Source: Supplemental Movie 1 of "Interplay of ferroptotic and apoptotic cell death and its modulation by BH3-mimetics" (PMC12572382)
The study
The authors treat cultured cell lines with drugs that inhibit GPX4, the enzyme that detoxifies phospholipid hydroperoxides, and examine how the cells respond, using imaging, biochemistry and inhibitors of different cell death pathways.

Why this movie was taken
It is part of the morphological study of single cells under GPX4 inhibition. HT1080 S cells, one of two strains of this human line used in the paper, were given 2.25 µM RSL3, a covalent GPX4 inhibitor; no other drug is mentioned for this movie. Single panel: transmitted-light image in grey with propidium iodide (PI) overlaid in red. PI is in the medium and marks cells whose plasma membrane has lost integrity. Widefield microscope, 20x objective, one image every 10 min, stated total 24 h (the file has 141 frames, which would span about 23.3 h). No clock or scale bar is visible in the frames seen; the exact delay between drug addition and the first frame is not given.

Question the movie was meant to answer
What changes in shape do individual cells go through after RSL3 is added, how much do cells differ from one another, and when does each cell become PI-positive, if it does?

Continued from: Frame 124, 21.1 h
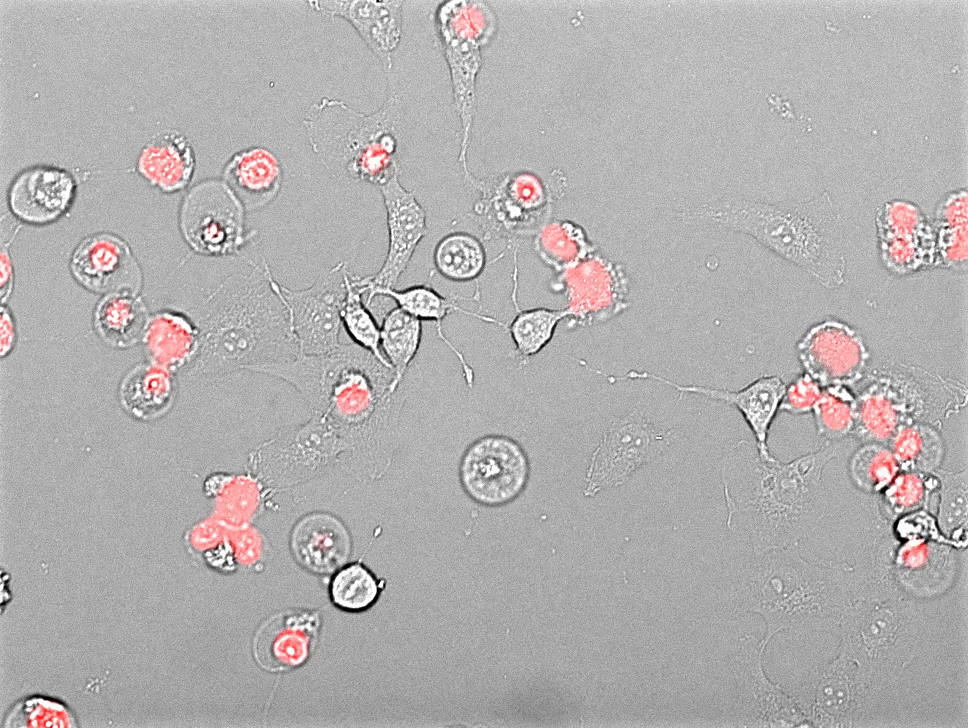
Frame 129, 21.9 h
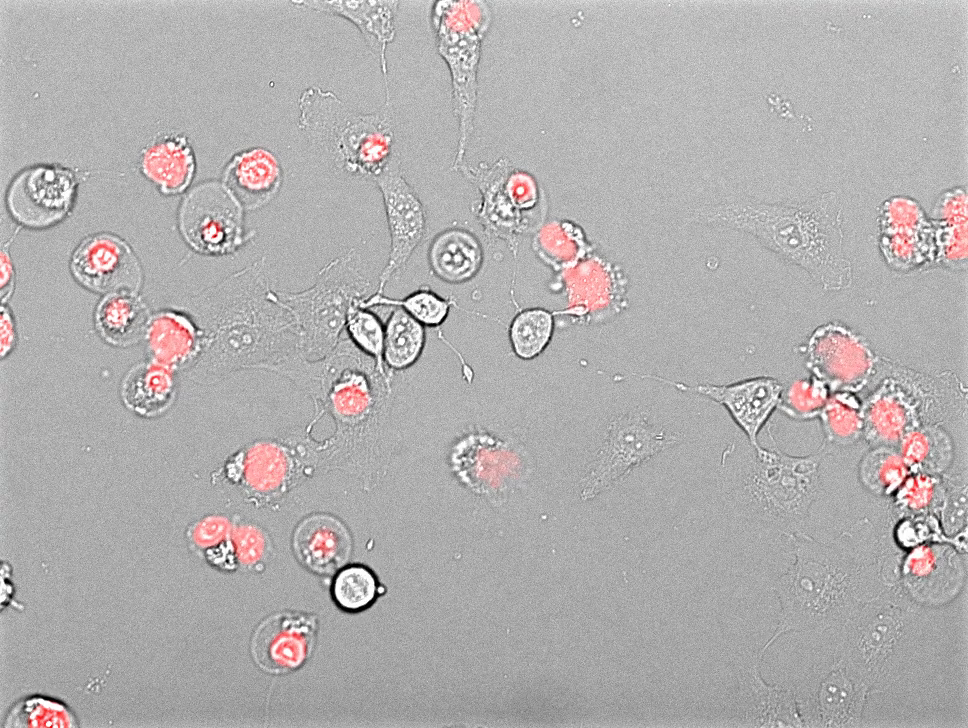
The isolated swollen sphere provides the clearest case yet of abrupt rupture. It is large and PI-negative at 21.1 h, yet by 21.3 h it has collapsed to a smaller granular remnant with PI on its nuclear material. Hours of gradual swelling therefore end within one 10-minute interval, as expected if the stretched membrane suddenly opens and releases its contents. Its PI signal then spreads and fades by 21.9 h, probably as the nucleus disperses or drifts out of focus.

The contracted central cells advance in shape without losing their barrier: their bodies fill out from spindles into smooth ovals, and the right-hand one rounds up. Nearby, the nucleolus-bearing sphere enlarges slightly, while the far-left sphere pales into a clear bulge with its granules pushed aside. All exclude PI.

Some spread cells remain mechanically active. One PI-positive corpse leaves the lower-left cluster and shifts toward a thin living neighbour, which is probably pulling it. The compact refractile lower-left sphere neither divides nor swells, but a bar across its centre at 21.8 h resembles a metaphase plate, so it may be held in mitosis rather than failing; its fate stays open.

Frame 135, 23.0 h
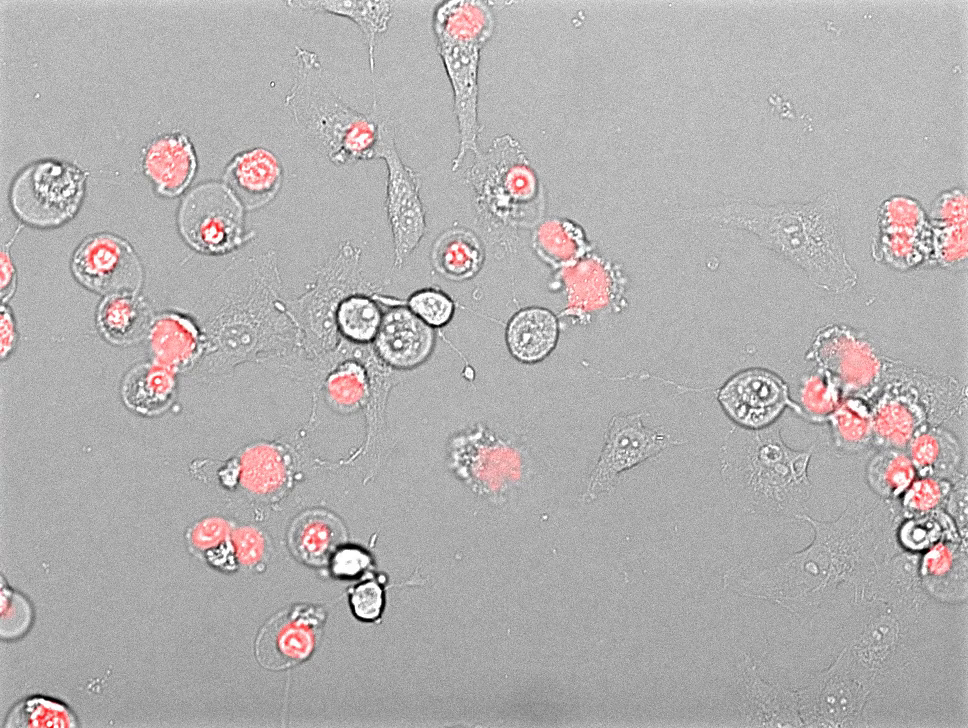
The culture is still dividing even as it dies: the compact refractile sphere at the lower left, whose fate I left open, splits into two PI-negative daughters between 22.6 and 22.8 h. Its rounding was therefore mitotic, although the daughters remain refractile and show no clear respreading yet, so their survival is unknown.

Elsewhere the failure sequence continues. The nucleolus-bearing central sphere admits PI by about 22.3 h without a large further increase in size, and its labelled nuclear material then condenses. At the left edge, a blebbing cell gives way to a smooth, pale sphere by 22.6 h, with faint PI at 23.0 h. This fits blebbing followed by water entry and rupture, though the cell is only partly in view.

The contracted central cells round and enlarge, and the polygonal cell beside the lower-right cluster draws in its corners and swells into a lemon shape. All still exclude PI, so they have probably entered the osmotic stage. A few spread cells persist, underlining how unequally cells resist GPX4 inhibition.

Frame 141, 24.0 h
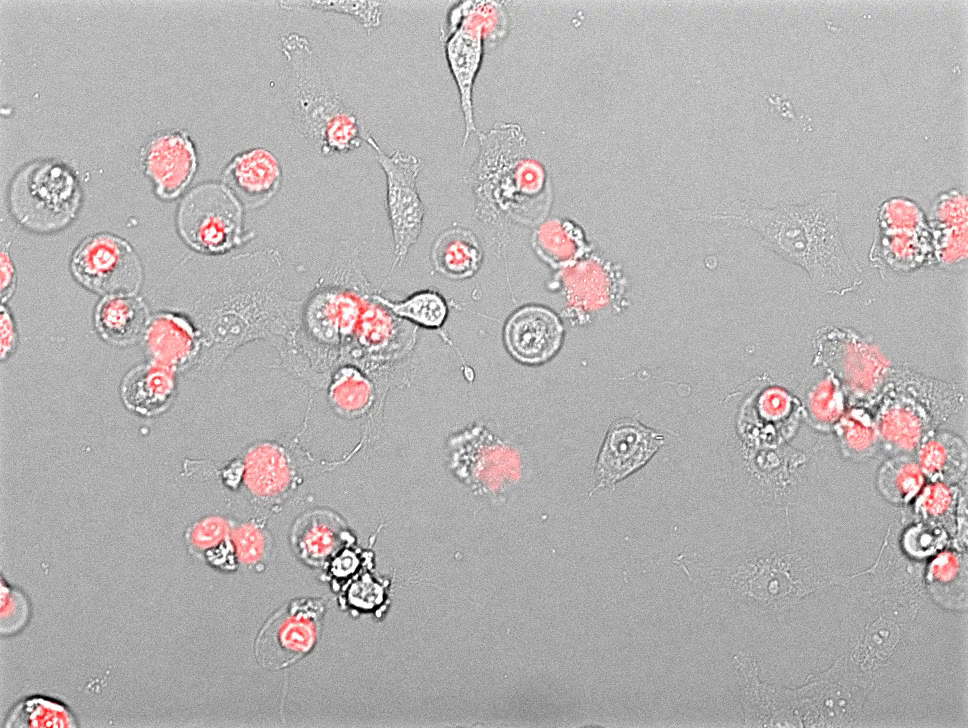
The osmotic stage I inferred for the central cells now ends in membrane failure for two of them. The lower sphere pales by 23.1 h and its nucleus takes up PI from about 23.5 h; its left neighbour, the daughter that blebbed from 19.4 h and then withdrew its blebs, swells, turns granular and is PI-positive by 24.0 h, so that recovery too was temporary. The teardrop-shaped third still excludes PI. The lemon-shaped cell beside the lower-right cluster rounds, then admits PI by 23.8 h.

The newborn lower-left daughters fail almost in unison. One briefly flattens at 23.3 h, so its adhesion machinery still worked, but it rounds again and both bleb violently by 23.7 h, still without PI. Shared inheritance or a shared neighbourhood could explain their synchrony, although the central-island sisters, one dead and the other apparently still spread, show that sisters need not match.

The upper-centre spindle contracts between 23.8 and 24.0 h, whereas the far-left sphere remains swollen and PI-negative. A few spread cells persist after a day, so resistance to GPX4 inhibition differs widely within this culture.

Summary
HT1080 cells need GPX4 to stop lipid peroxides propagating through their membranes. With GPX4 inhibited by RSL3, survival probably depends on how long each cell's other defences last. At 0 h all but one cell excluded PI, and most spread, ruffled and divided normally for hours. The first on-camera loss of membrane integrity came at about 4.6 h and the second by 8.4 h. Deaths spread from about 10 h, came fastest between 14 and 16 h, then continued in waves to the end.

A typical failing cell contracted and detached, leaving retraction fibres, and sometimes blebbed. It then swelled and paled before its nucleus took up PI, and often shrank afterwards. This order fits membrane leak, water entry and rupture, although the movie measures neither lipid peroxidation nor ion flow. Division persisted until 22.6–22.8 h, so the cell cycle was not uniformly blocked, but several late daughters failed within hours and two pairs came to share one swollen outline. At 24.0 h most cells were PI-positive, a few were swollen or blebbing but PI-negative, and some remained spread.

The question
The movie answers the question clearly for shape and differences between cells, and partly for cause. Most followed cells contracted, rounded and swelled before admitting PI (6.5–8.4, 17.3–19.9 and 18.3–21.3 h), but blebbing was optional and one compact cell labelled with little swelling (16.1 h). PI entry ranged from about 4.6 h to 24.0 h, with some cells never labelling. The lag from first contraction to PI was about two to three hours in several followed cells but could be much longer: the far-left cell contracted by 16.6 h and was still PI-negative at 24.0 h. Rounding alone misleads, because mitotic cells round too. Ten-minute sampling, crowding and the lack of an untreated or ferroptosis-inhibitor control limit exact timing and attribution to RSL3.

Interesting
1. Blebbing can reverse, but only as a reprieve. Three cells retracted their blebs into PI-negative spindles (two right-hand cells by 14.2 h and a central one by 20.6 h), yet all three later admitted PI (14.9, 15.6 and 24.0 h). ESCRT-III repair delays ferroptotic death in other cells (PMC8167089) and could buy such time. I am confident of the sequence but unsure of the mechanism. Imaging actin and calcium, while inhibiting myosin II or ESCRT-III, would test it.

2. PI entry does not always destroy the cell's outline. The isolated sphere collapsed by 21.3 h, but the lower-left cell, PI-positive from about 16.6 h, still carried a ballooned envelope at 24.0 h. Small pores may open without full rupture; macrophages lacking NINJ1 keep such balloons during ferroptosis (PMC10987646). I am confident of the contrast and unsure of its cause. Dextrans of graded size, LDH release and NINJ1 knockout would test it.

3. Deaths sometimes matched in time. Touching cells took up PI closer together than chance (mean 2.7 h apart, against 5.1 h after shuffling; p about 0.02 in one exploratory test of 36 onsets), but no front crossed the field, unlike the trigger waves of ferroptosis seen in other human cells (PMC11639682). Inheritance is a weak explanation: the lower-left sisters blebbed together by 23.7 h, but of two other sister pairs, each had one daughter bleb while the other stayed spread. Local spread or a shared history could explain the clustering, and confidence is low. Lineage tracking and mixing GPX4-deficient with protected cells would separate these.

